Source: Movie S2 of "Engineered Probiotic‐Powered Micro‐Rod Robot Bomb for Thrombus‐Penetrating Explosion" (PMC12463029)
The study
The authors use the rod-shaped probiotic Escherichia coli Nissle 1917 (EcN) as a carrier for drugs against blood clots. They attach carbon nanotubes bearing the clot-dissolving drug rt-PA, and platelet-membrane vesicles loaded with L-arginine, to the bacterial surface. The coated bacterium is called SrEcNPL.

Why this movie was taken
It is part of the tests of how bacteria move before and after coating. Bacteria are labelled with SYTO9 (green, live-bacteria stain) and filmed by laser confocal microscopy with a 100x objective; the trajectory analysis used medium with 10% serum. The wide frame may hold two panels side by side, EcN and SrEcNPL, but no label confirms this or says which side is which. The matching trajectory figure covers 20 s; the movie's own timing and scale are not given.

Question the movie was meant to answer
How do the labelled bacteria change position over time, and does this differ between uncoated and coated bacteria?

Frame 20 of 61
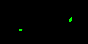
The system is a swimming bacterium, E. coli Nissle 1917, being tested as a drug carrier. Each rod-shaped cell normally swims with several flagella, whose rotary motors are driven by protons flowing into the cell. In E. coli generally, counterclockwise rotation bundles the flagella and drives a run, while clockwise rotation of one or more motors loosens the bundle and causes a tumble that reorients the cell. At this scale viscosity dominates, so a cell stops almost at once when thrust stops. Nanotubes and membrane vesicles on the surface could add drag or hinder the flagella, and the experiment asks whether coated cells still travel.

Here SYTO9, bound to nucleic acids, seems to mark two bacteria, but they are one body seen twice: the two halves of the movie are a single recording played 30 frames apart. The earlier view now gives a larger, irregular outline with a narrow extension; the later view gives a short, compact one. No coated cell is therefore being compared with an uncoated one, and the gap between the views is not a distance between cells. Flagella and coating are unstained.

One body giving both outlines suggests a rod changing its tilt or depth, though two joined cells remain possible because each outline is only about ten saturated samples. SYTO9 enters live and dead bacteria alike (PMC12919939), and one frame cannot distinguish swimming from Brownian drift or attachment to the glass. Displacement and turning in each view must do that.

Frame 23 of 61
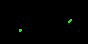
The bacterium shifts and reorients in the earlier view without making a sustained run. It takes two small steps nearly at right angles, the larger about a fifth of its length, then almost rests; its net gain is about a quarter of its length. Its irregular outline gives way to a slim, slanted rod, which makes a compact clump less likely and favours one cell, or two joined end to end. The earlier bulges were probably the rod tilting in depth or moving while the laser scanned it, though coarse sampling adds to them.

A brief flagellar push or a tumble could produce such steps, but so could Brownian motion, which readily jostles and rotates a micrometre-sized rod. With no known time scale, neither can be excluded.

In the later view the same bacterium shifts once and partly returns, ending close to where it began this interval. Its outline broadens abruptly at the first step, too fast for growth, so a dim or tilted part of the rod probably came into view. It makes no clear progress in these frames, which could mean a pause, idle motors or loose contact with the glass.

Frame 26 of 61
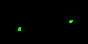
The bacterium is free enough to move and reorient at both moments shown, but in neither does it make a run that carries it clear of its starting point. In the later view it now creeps by roughly 0.4 of its compact outline's length. It advances mostly in one direction in small increments, drifting sideways toward the end, so firm attachment along its whole length is unlikely. Weak flagellar thrust, Brownian motion or a loose tether could each do this.

In the earlier view it steps one way and then returns past its start while creeping sideways, so its net gain is small. It swings to a shallower angle, looks longest partway through, then shortens abruptly. That is too fast for growth or division and probably reflects the rod tilting in depth, though coarse sampling exaggerates it.

The net displacements differ in direction because they belong to different moments of one track. They show that the cell changes heading, but cannot rule out flow or stage drift, which would need a second cell or a fixed bead in the same field. Active swimming remains unproven, and coating status unknown.

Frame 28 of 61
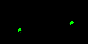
The bacterium makes one modest shift in each view and no run. In the earlier view its outline first shortens to a squat block, consistent with the rod tipping in depth, and then moves by about a third of its shortened length. It also gains a little ground sideways across the interval. In the later view it shifts about a fifth of its outline's length in that second step. The apparent stillness just before is no evidence of a resting cell, because the image there is an exact repeat, probably a duplicated frame.

The two shifts point the same way, but they come from different moments of one recording, so their coincidence on screen does not indicate shared flow or stage movement. Brownian motion, weak flagellar thrust or drift acting at either time could explain them.

Both outlines turn ragged during the shift, probably through motion during scanning and coarse sampling. The faint speck beside the compact outline is not evidence of division or shed coating.

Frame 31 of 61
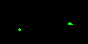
The bacterium wanders and turns in the earlier view but stays almost in place in the later one, so one cell alternates between small excursions and pauses. In the earlier view it gains about a third of its own greatest length. It does so in uneven steps, part of the largest being reversed by the next, so it still shows no steady run. Brownian motion, brief flagellar thrust or drift could explain this; the stillness in the later view belongs to another moment and cannot exclude drift.

The outline narrows at its middle, becomes compact, then appears long again at a new angle. This fits a rod tipping through the confocal focal plane and settling flatter. The waist vanishes at once, so it is not evidence of division, though two joined cells remain possible. At frame 31 the earlier view reaches exactly the image with which the later view opened the movie, direct evidence that both follow one bacterium.

In the later view the outline changes and shrinks, probably through tilt, defocus or coarse sampling. The speck beside it has gone, consistent with flicker. Coating status remains unknown.

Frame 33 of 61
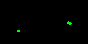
The bacterium makes its clearer move in the later view, but mainly as a single step, so it has not begun a sustained run. It first holds position while its three-lobed outline simplifies and one lobe fades. Then it shifts by a little under half the length of its compact outline and appears as a plain short rod. That shape fits a rod settling flat in the focal plane or one still tilted with only part of it in view. The shift further weakens the idea of firm attachment at that time.

In the earlier view the same bacterium moves only about a fifth of its length. It loses its narrow tail, then extends at the opposite end into a more slanted outline. A faint speck there becomes part of the body, so it was probably a dim or undersampled cell end.

The two steps agree along one axis and oppose along the other, but as separate moments in one track they say nothing about a common drift. Brownian motion, brief flagellar thrust or drift could produce each, and the steps are only one or two samples long.

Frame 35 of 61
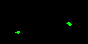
The bacterium continues in the later view the direction of its previous step, moving about 0.45 of its starting outline's length in two steps. With that step, this is its most persistent travel so far in this view, roughly one compact outline's length in all. Weak flagellar thrust, drift or a chance run of Brownian steps could produce it, but it is still no clear swimming run. In the earlier view the bacterium moves much less, about 0.15 of its length net. The similar headings do not reveal shared drift, because the views show different times.

In the later view the outline abruptly looks more than half again as long because one end extends while the other barely shifts. That is too sudden for growth, so a dim or tilted end probably came into focus. The short outline just before was therefore more likely a partly hidden rod than one lying flat. The outlines in the two views are now similar in length, as expected when one bacterium merely tilts, and this weakens the case for two joined cells.

In the earlier view the rod also swings to a steeper slant, consistent with rotational Brownian motion or a brief push.

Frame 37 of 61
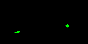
The bacterium tips and travels in the earlier view, while in the later view it holds one end in place and mostly changes tilt. In the earlier view its outline first shortens while its centre moves about a sixth of its starting length, as expected if the rod rotates toward the optical axis while drifting. It then steps obliquely by roughly half its foreshortened length. Together these shifts carry it nearly half its starting length, the largest displacement of any interval so far. Brownian motion, a brief flagellar push or drift could explain this; two steps are still not a run. The later view cannot test drift, because it shows another time.

In the later view one end disappears and then returns, leaving the other almost unmoved. This supports the idea of an end moving in and out of focus. A loose attachment near the steady end is possible, though coarse sampling could mimic it. The transient speck beside it is probably flicker.

The later view now gives the longer outline. Since both views show one bacterium, apparent size follows its tilt and depth and says nothing about coating.

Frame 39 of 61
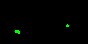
The bacterium pivots without travelling in the later view, which is consistent with it being held near one end at this moment. Its far end vanishes and its slim, flat-lying outline becomes a squat block turned crosswise. The far side then fills out again, while the opposite edge stays almost fixed throughout. A partly attached cell rocked by Brownian motion would do this. In other work, E. coli tethered by a flagellum is spun by its motor (PMC4938119), but two abrupt changes do not establish rotation here, and a fixed edge over three coarse frames is weak evidence of attachment.

Its outline also ends about twice as broad as the slim rod, too fast for growth and more than tilt alone explains. The same bacterium looked about as broad in the opening frames of the earlier view, before narrowing. Probably it moved in depth or during the scan, with saturation spreading the signal; a second, overlapping cell is less likely but possible.

In the earlier view the bacterium keeps its central position while its short projections change, so its last step did not begin a run. The different outlines are two moments of one cell, so apparent size remains no guide to coating.

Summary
In E. coli Nissle, proton-driven motors turn flagella to produce runs, broken by reorienting tumbles. SYTO9 here marks nucleic acid; flagella, coating and viability are not reported. The apparent pair is one bacterium, or one joined body, shown twice: the movie's halves are a single recording played 30 frames apart, identical in all 31 images they share. The initially larger outline is the earlier view, the compact one the later view. Together they give one track of 91 images, with no clock or scale.

The bacterium made no sustained run. Between frames 20 and 39 it travelled about 1.3 of its starting length in the earlier view, in uneven, partly reversed steps. In the later view it paused to frame 31, shifted between frames 31 and 35, then pivoted about a nearly fixed edge; its net travel was about one compact outline, or 0.7 of its typical length. Over the whole track it typically moved about 0.16 of a body length per frame and ended nearly four lengths from its start.

Its outline changed too quickly for growth, probably through tilting, defocus, motion during scanning and coarse sampling. Brownian motion with weak thrust or slow drift could explain the track.

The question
The movie shows how one labelled body changes position: small, irregular steps that add up slowly. Successive steps are uncorrelated, as in Brownian motion, but a weak bias in one direction makes displacement grow faster than a pure random walk over longer intervals. If the 20 s trajectory figure applies to this movie, an E. coli swimming at the 8 micrometres per second reported in buffer (PMC4938119) would cover about one body length per frame; this one covers far less.

It does not answer whether coating matters. Both halves show the same bacterium, so there is no uncoated–coated comparison, and differences between them are differences in time. Its coating is unidentified, and no second cell, bead or dead cell separates swimming from flow, stage drift or Brownian motion. Active swimming is unproven.

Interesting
1. The bacterium stayed near one place for about the first 18 frames of the earlier view, with an outline nearly twice as large as later, then narrowed and began to wander. It may have changed depth or left loose contact with the glass. Confidence is low. Three-dimensional tracking with labelled flagella, on adhesive and non-adhesive glass, would test this.

2. The bacterium progressed mainly one way despite its reversals. This could mean weak, interrupted propulsion, slow flow or a chance Brownian path. Confidence in the directional bias is moderate; confidence in propulsion is low. Tracking many cells beside passive beads and motor-deficient mutants, with mean-squared displacement analysis, would test it.

3. The pivot in the later view, with one edge fixed between frames 35 and 39, did not become lasting attachment: the bacterium moved on by about one body length by frame 53, then turned partly back. In another movie of the study, most tracked bacteria kept their positions, some while pivoting. A brief contact or a chance pause are both possible; faster imaging at higher sampling would distinguish them.

